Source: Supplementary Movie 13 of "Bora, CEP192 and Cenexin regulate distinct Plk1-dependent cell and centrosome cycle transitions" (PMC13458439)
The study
The kinase Plk1 acts at several steps of the cell and centrosome cycles and has several activators, among them Bora, Cep192 and Cenexin. The authors deplete these by siRNA in human hTERT-RPE1 cells and ask which Plk1-dependent steps each one affects.

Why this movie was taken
It is one of a set of long-term live recordings used to time cell cycle phases after each depletion. These cells were treated with siRNA against Cenexin, a centrosomal protein; this recording is for S phase. Cells carry endogenously tagged mRuby-PCNA (red). According to the paper, nuclear PCNA is punctate at active replication forks in S phase, diffuse and low in G1, and more uniform and brighter in G2. SiR-tubulin (microtubules) and SPY505-DNA were also added; from the frames, green appears to be microtubules and blue-purple DNA, but no colour key is given. Single panel, 60x objective, one image every 10 min; the printed clock (hours:minutes) runs from 00:00 to 05:40. Scale bar 5 µm.

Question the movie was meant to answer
How does the nuclear PCNA pattern change over time in a Cenexin-depleted cell, and how long does S phase last?

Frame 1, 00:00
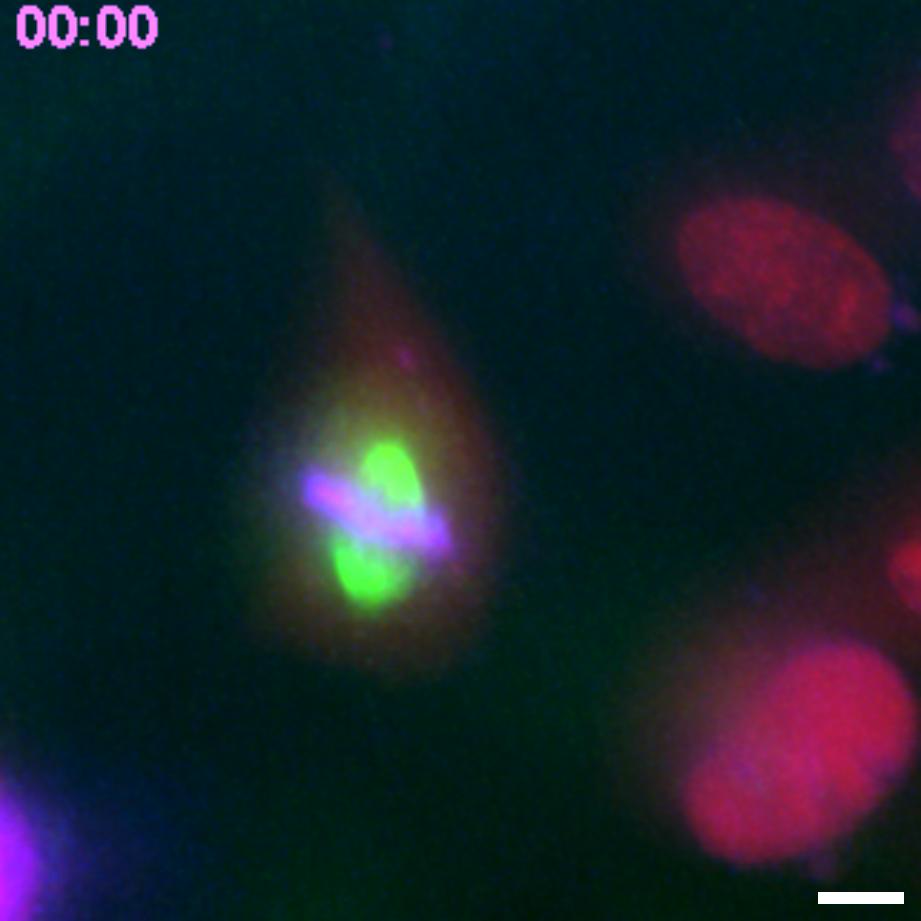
These human RPE1 cells have been treated with siRNA against Cenexin, known from other work as a mother-centriole appendage protein and here tested as one of several activators of Plk1. The readout is PCNA, the sliding clamp that holds DNA polymerases on their template. As origins fire, PCNA loads at replication forks and gathers into foci, and it returns to a diffuse pool when synthesis ends, so the lifetime of the foci measures S phase. If Cenexin supported a Plk1 function needed for replication, S phase should start late, run long or look abnormal.

The central cell is in metaphase: its chromosomes are aligned in a tight plate across a bipolar spindle with two dense microtubule halves. Treated cells can therefore still build two poles, though the frame cannot show how completely Cenexin is lost. With no nuclear envelope to retain it, PCNA spreads faintly through the cytoplasm, including a tapered extension the cell has kept despite rounding.

The neighbours are in interphase, with PCNA concentrated in their nuclei. The larger, brighter, even nucleus is probably in G2. The smaller, dimmer one is already granular, with some 30–40 weak PCNA spots and a few broader patches, about twice the unevenness of the large nucleus. It is therefore probably already replicating, and its S-phase start cannot be timed.

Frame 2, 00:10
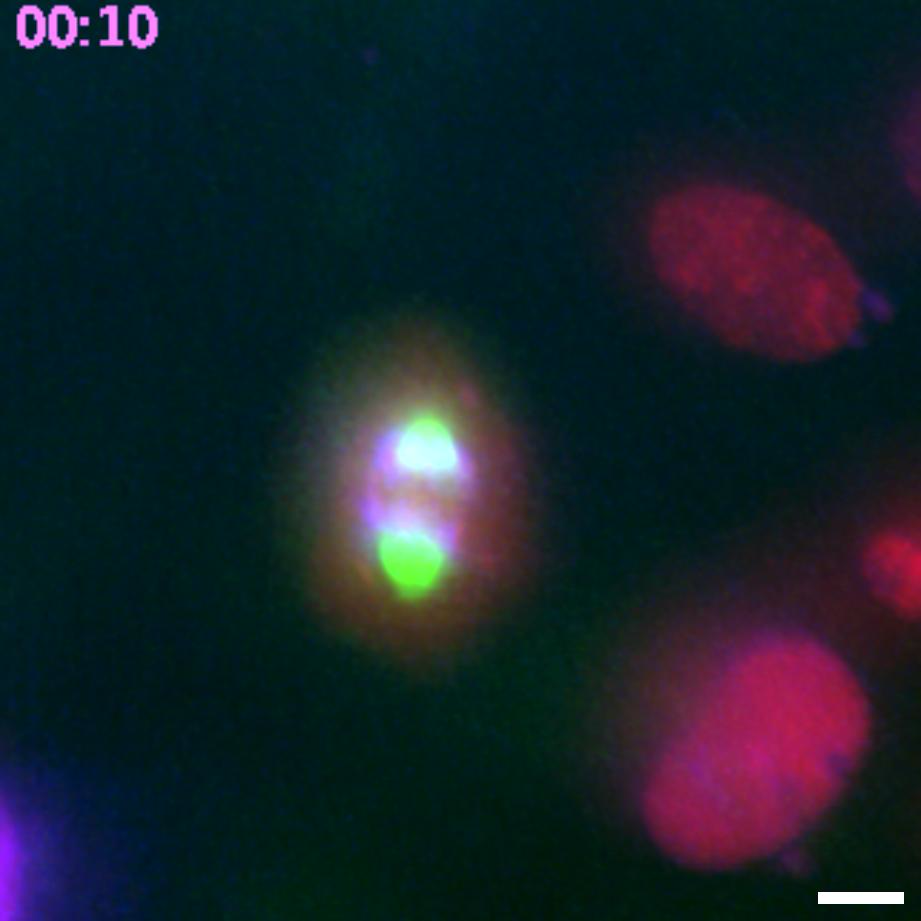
The central cell has entered anaphase: its single plate has split into two chromatid sets, each now close to its own spindle pole. The spindle checkpoint must therefore have been satisfied, and the underlying steps, known from other work, are APC/C activation and separase cleavage of cohesin. The poles are only slightly farther apart than at metaphase, so most of the movement so far is probably anaphase A, in which kinetochore fibres shorten and draw the chromatids poleward. DNA at the margins of each set lags toward the midzone, as trailing chromosome arms would; a lagging chromosome cannot be excluded. Whatever Cenexin remains, this cell can still align its chromosomes and begin separating them.

PCNA is still spread through the cytoplasm, as expected before nuclear envelopes reform. The cell's tapered extension is no longer visible, so it has retracted or left focus.

The neighbours' PCNA patterns have barely changed: the larger nucleus stays even, and the smaller keeps its weak foci, consistent with S phase already under way.

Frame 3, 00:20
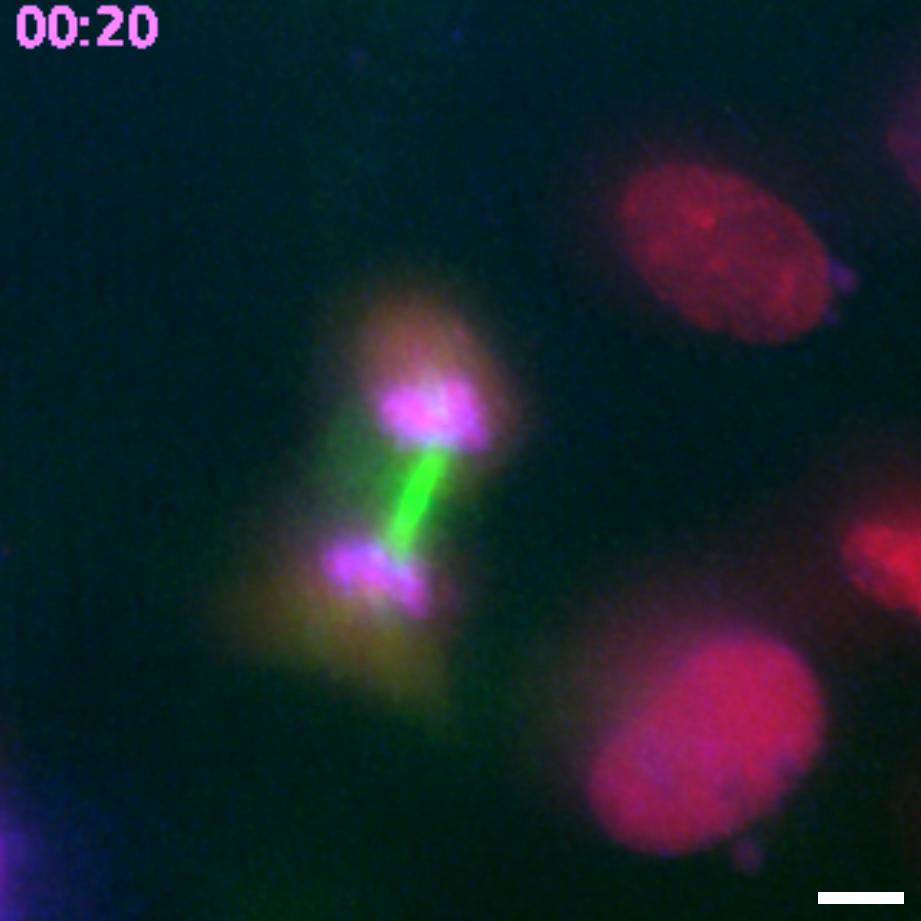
The dividing cell has passed through anaphase B into telophase and is in cytokinesis. Its chromatid sets have moved from roughly 4 to 10 µm apart, the dense polar microtubules have gone, and one tight bundle now joins the daughters across a narrow waist. A contractile ring has probably pulled the furrow in and compacted the central spindle; abscission need not have happened yet. No DNA is visible between the sets, which favours trailing arms over a lagging chromosome at 00:10. In other work, Plk1 at the midzone promotes Ect2 recruitment, RhoA activation and furrowing (PMC7113694), so this cell apparently keeps enough Plk1 activity for that step.

Signal in the PCNA channel stands out a little more over the compact chromatin than at metaphase, which could be early nuclear import. But the metaphase plate was bright in that channel too, before any envelope existed, so overlap with the DNA dye is likely; much PCNA remains cytoplasmic. The lower daughter's angular outline suggests it is beginning to respread.

The smaller neighbouring nucleus keeps its weak PCNA foci with little change in number or contrast, so its S-phase state is steady.

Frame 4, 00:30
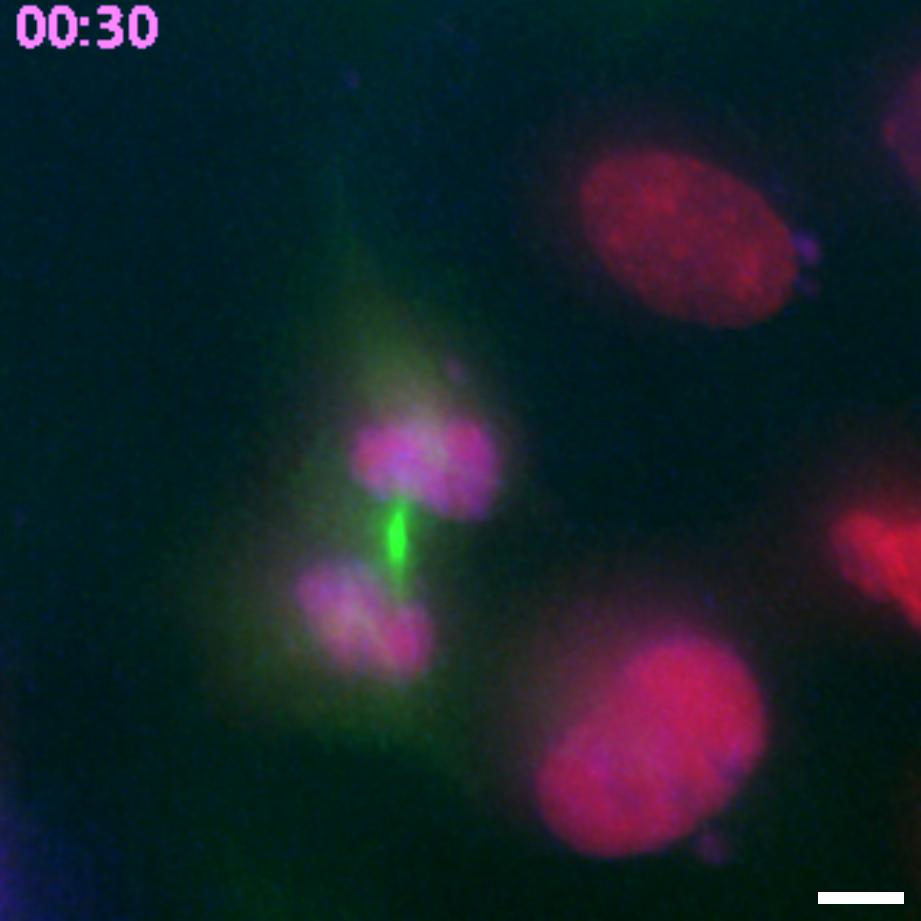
The daughters are leaving mitosis and rebuilding interphase nuclei. PCNA is now concentrated over both chromatin masses, while its cytoplasmic signal has fallen sharply, so the earlier hint of import holds up: nuclear envelopes have probably sealed enough for import to resume. Over the same 10 min the chromatin masses have grown by about a third in each dimension and their DNA signal has dimmed, as expected from decondensation and nuclear swelling. PCNA shows no foci, fitting very early G1.

The chromatin sets remain about 10 µm apart, so spindle elongation has ended. The microtubule bundle between them has become shorter and tapered, probably maturing into a midbody; it still links the daughters, so abscission is not evident. Diffuse tubulin now fills both cell bodies, and the upper daughter has a faint tapered extension, suggesting interphase microtubules are regrowing as the cells respread.

The smaller neighbour keeps its PCNA speckles and the larger stays uniform; neither has changed phase.

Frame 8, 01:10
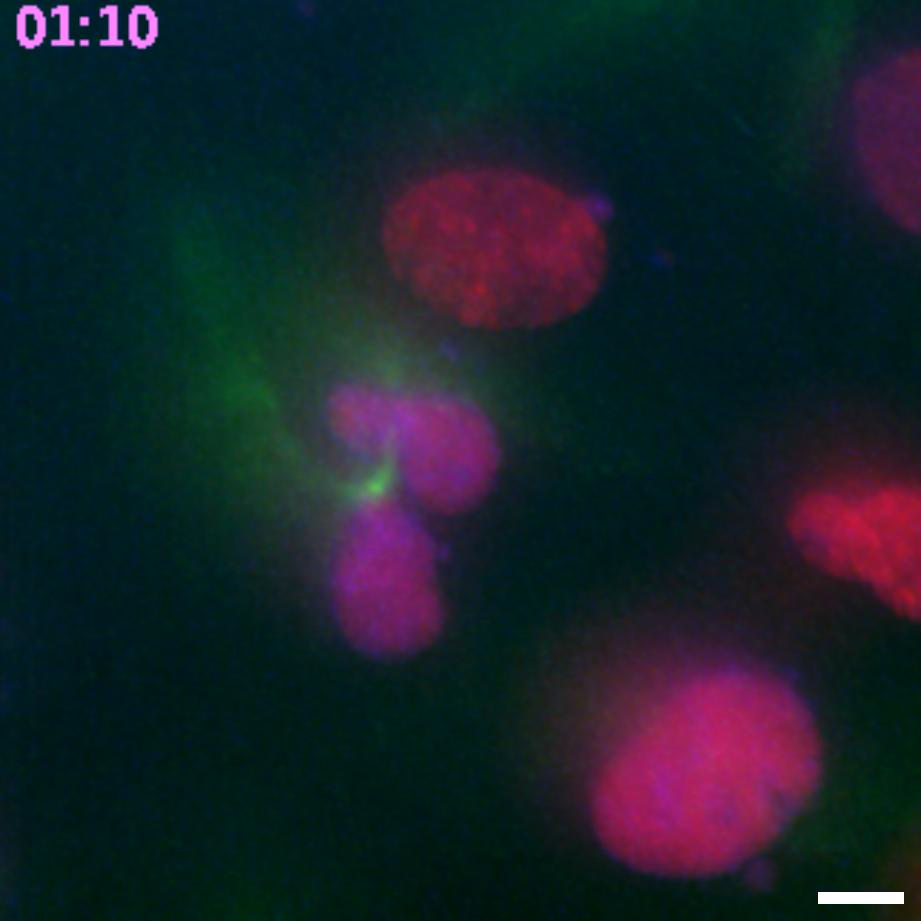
The daughters are settling into early G1. Their nuclei have kept swelling and smoothing as chromatin decondenses, and PCNA inside them is dimmer and free of foci. Dilution into the larger nuclei probably explains much of the dimming; bleaching is less likely because the neighbours stay bright. The upper nucleus is bilobed, perhaps a shape inherited from the curved anaphase chromatin, though a segregation error cannot be ruled out.

The nuclei have drawn closer, from roughly 10 to 8 µm between centres, while the intercellular microtubule bundle has gradually shortened, tilted and dimmed. Such loss is expected as the midbody matures toward abscission, but a remnant persists and the cut is not resolved. Tubulin spreading to one side of the pair suggests the daughters are flattening.

The smaller neighbour has moved steadily, about 11 µm in 40 min, probably by migration. Its PCNA foci persist at much the same number and contrast, though some stand out as more discrete spots, so it is probably still in early S phase. The larger neighbour remains uniform and bright, consistent with G2, with no sign of mitotic entry.

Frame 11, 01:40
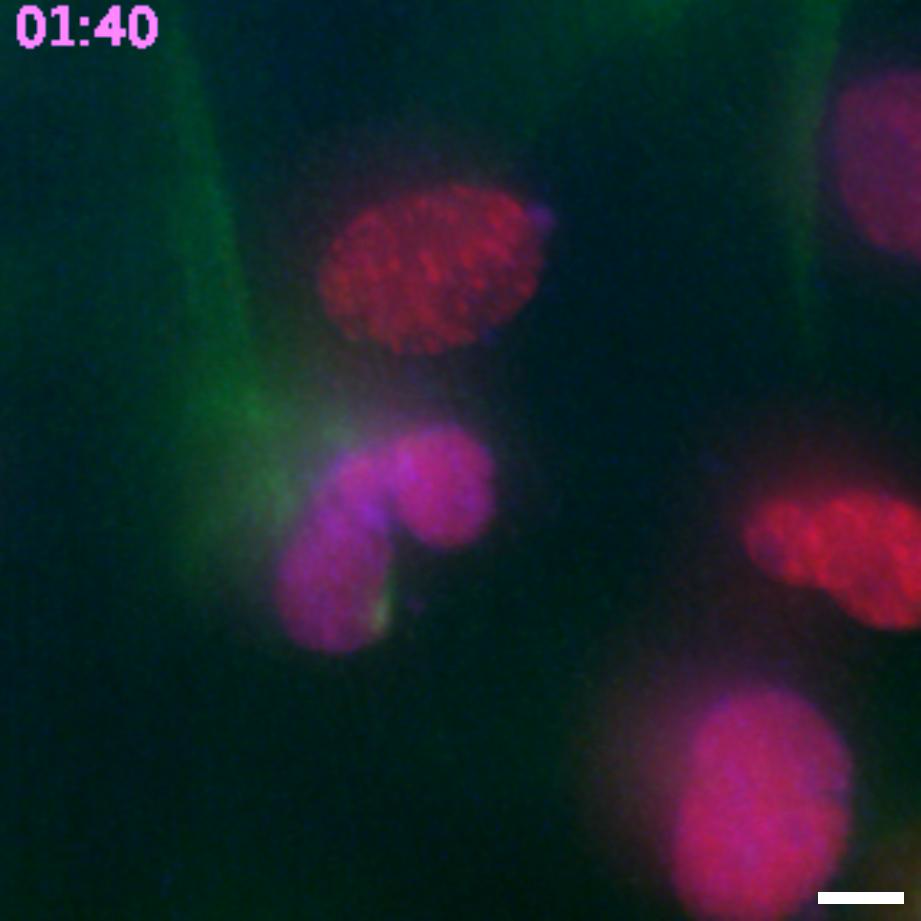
The smaller neighbour is in S phase: its PCNA lies in many small foci across the nucleus, now somewhat sharper, and they have persisted since the first frame, so a focus change alone is an unlikely explanation. Its origins were already firing when the movie began, so its S-phase start cannot be timed here; foci have lasted at least 1 h 40 min. A DNA-positive body stays at its rim, perhaps a micronucleus or bleb. The bright, lobed nucleus entering from the side has coarse PCNA patches and may also be replicating.

The daughters remain in early G1, with PCNA diffuse and free of foci. One or both are respreading: a tubulin-rich process has lengthened to at least 25 µm, as interphase microtubules extend. Their nuclei now touch or overlap. The midbody remnant has slid from between them to the lower nucleus's flank and faded, consistent with abscission on at least one side, though displacement of an intact bridge, or even furrow regression, remains possible.

The larger neighbour is still uniform, consistent with G2.

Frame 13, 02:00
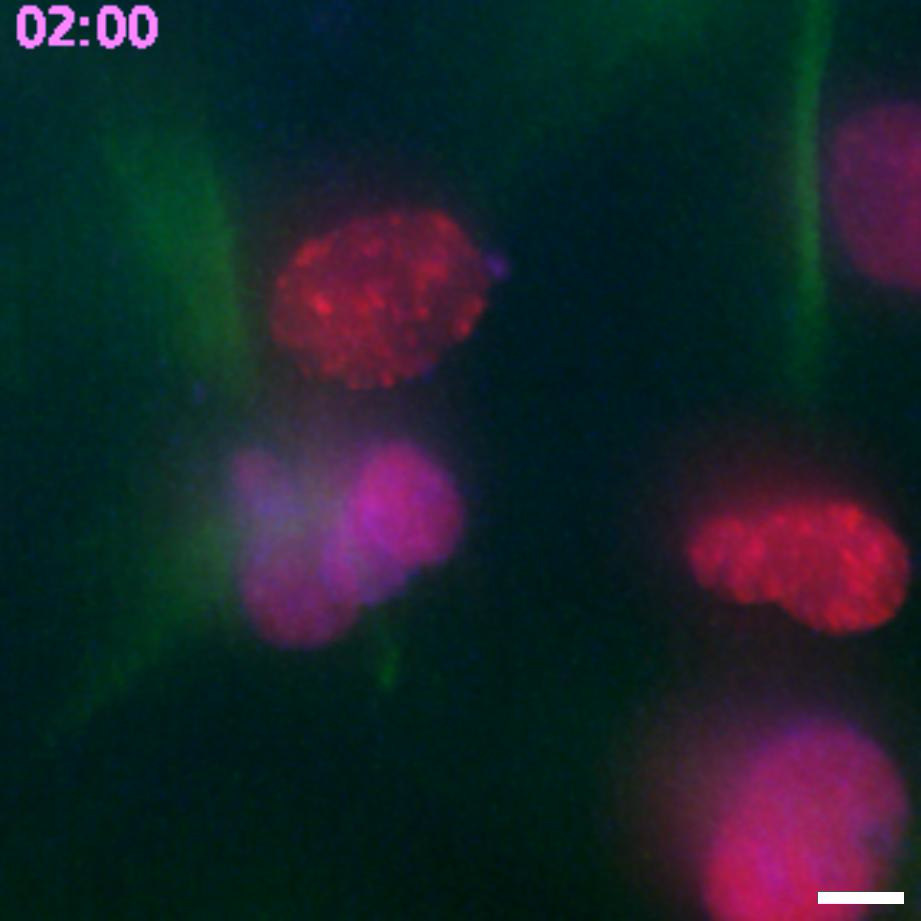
The smaller neighbour is moving through S phase. Over 20 min its PCNA foci have become larger and brighter without becoming clearly fewer, over a nucleoplasm that has hardly changed, with several now along the nuclear edge. In other mammalian cells, enlarging foci at nucleoli, the nuclear edge and other heterochromatin mark the move from early to mid S phase (as in HeLa cells, PMC3447815), so this cell is probably entering mid S phase. The change is stepwise through 01:50, though focus may sharpen it. The DNA-positive body travels with the nucleus but shows little PCNA, so if it is a micronucleus, import or replication may be poor.

The lobed neighbour, now more fully in view, has distinct PCNA patches, strengthening the case that it too is replicating.

The daughters stay in G1, with diffuse PCNA. Their nuclei overlap more, and one is partly out of focus. A second tubulin-rich process now spreads from them as the first blurs, suggesting continued respreading. The midbody remnant projects beyond the nuclei, faint; whether it still links the daughters is unclear. The large neighbour remains G2-like.

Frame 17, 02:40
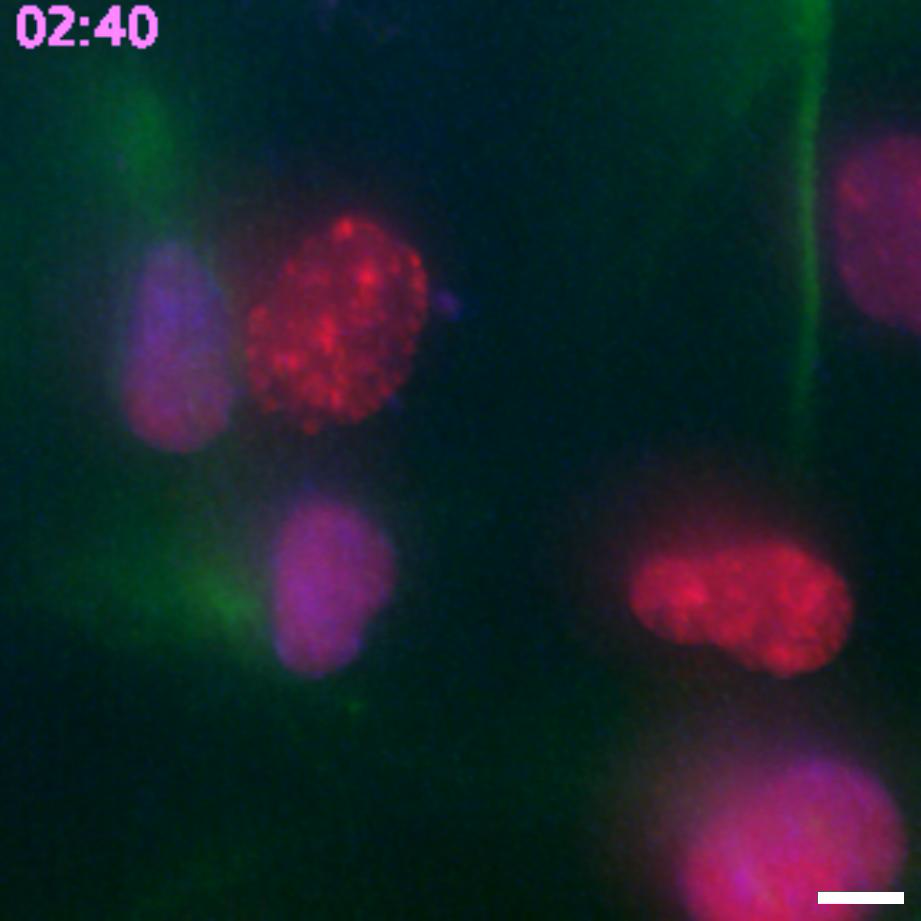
The daughters have become two separately moving G1 cells. Their overlapping nuclei part within the first 10 min, and the smoother, formerly lower nucleus migrates up past its bilobed sister and then the S-phase neighbour, leaving the centres about 17 µm apart. This makes the furrow regression considered at 01:40 unlikely. The sisters have thus exchanged places: the bilobed one is now the lower daughter. The midbody remnant has shrunk to a faint dot beside this lower daughter, off the line between the pair, so abscission has probably occurred on at least one side, though the cut itself was not seen. Both nuclei keep dim, diffuse PCNA, with no sign of replication starting.

The S-phase neighbour continues its replication programme: PCNA foci have coarsened into bright interior clusters, with smaller spots still lining the edge. This supports mid S phase, perhaps moving toward late S, as forks work through clustered heterochromatin domains. Foci have now lasted at least 2 h 40 min, only a lower limit on S phase. The lobed nucleus also shows coarse PCNA patches, though less crisply. The large neighbour remains G2-like.

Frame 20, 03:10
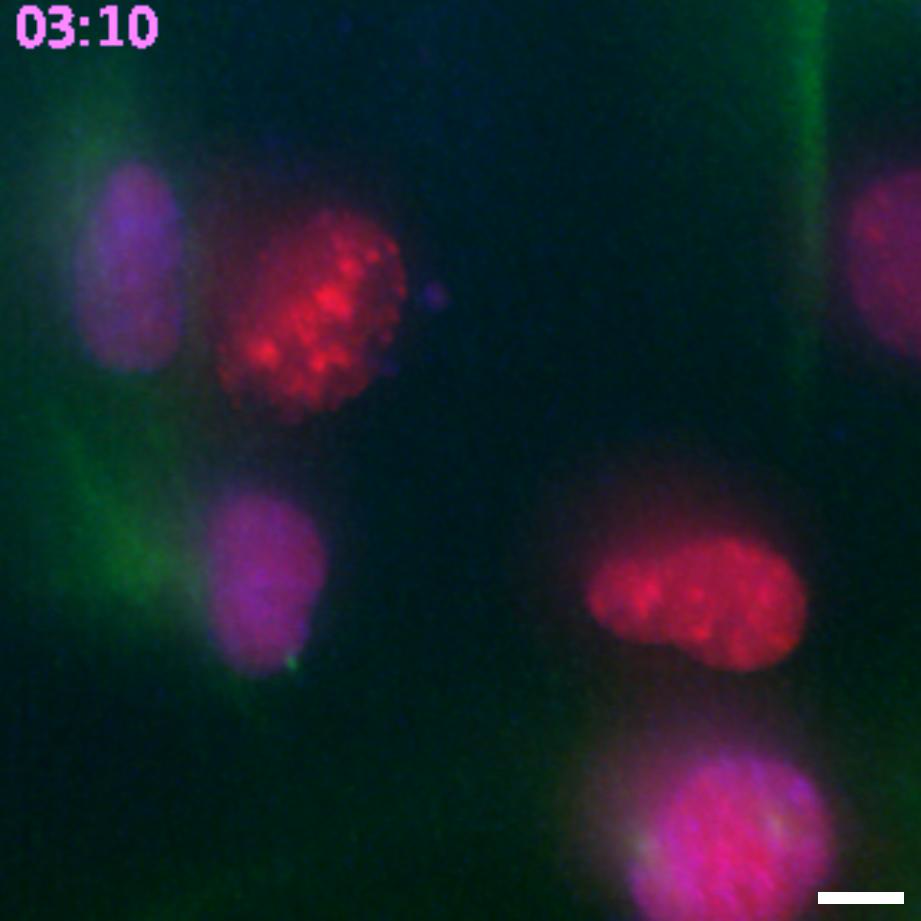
The large neighbour, G2-like until now, appears to be entering mitosis. Its DNA has become mottled, and two tubulin-rich spots about 8 µm apart now lie over or beside its nucleus; at least one was already faintly visible at 02:50 and has brightened since. These are probably separating centrosomes nucleating more microtubules as chromosomes condense, making prophase the best reading. PCNA is still concentrated over the nucleus, so the envelope has probably not broken down. In other work Plk1 promotes both mitotic entry and centrosome maturation; neither seems blocked here, though residual Cenexin is unknown.

The S-phase neighbour is probably nearing late S: its PCNA has merged stepwise into a band of large clusters, with fewer small spots and part of the nucleus largely cleared. Foci have lasted at least 3 h 10 min. The lobed nucleus keeps discrete PCNA patches and is about as granular as an hour ago, so it is probably still replicating; its stage within S is unclear.

The daughters stay in G1, now about 20 µm apart. The midbody remnant travels with the lower one, supporting completed abscission.

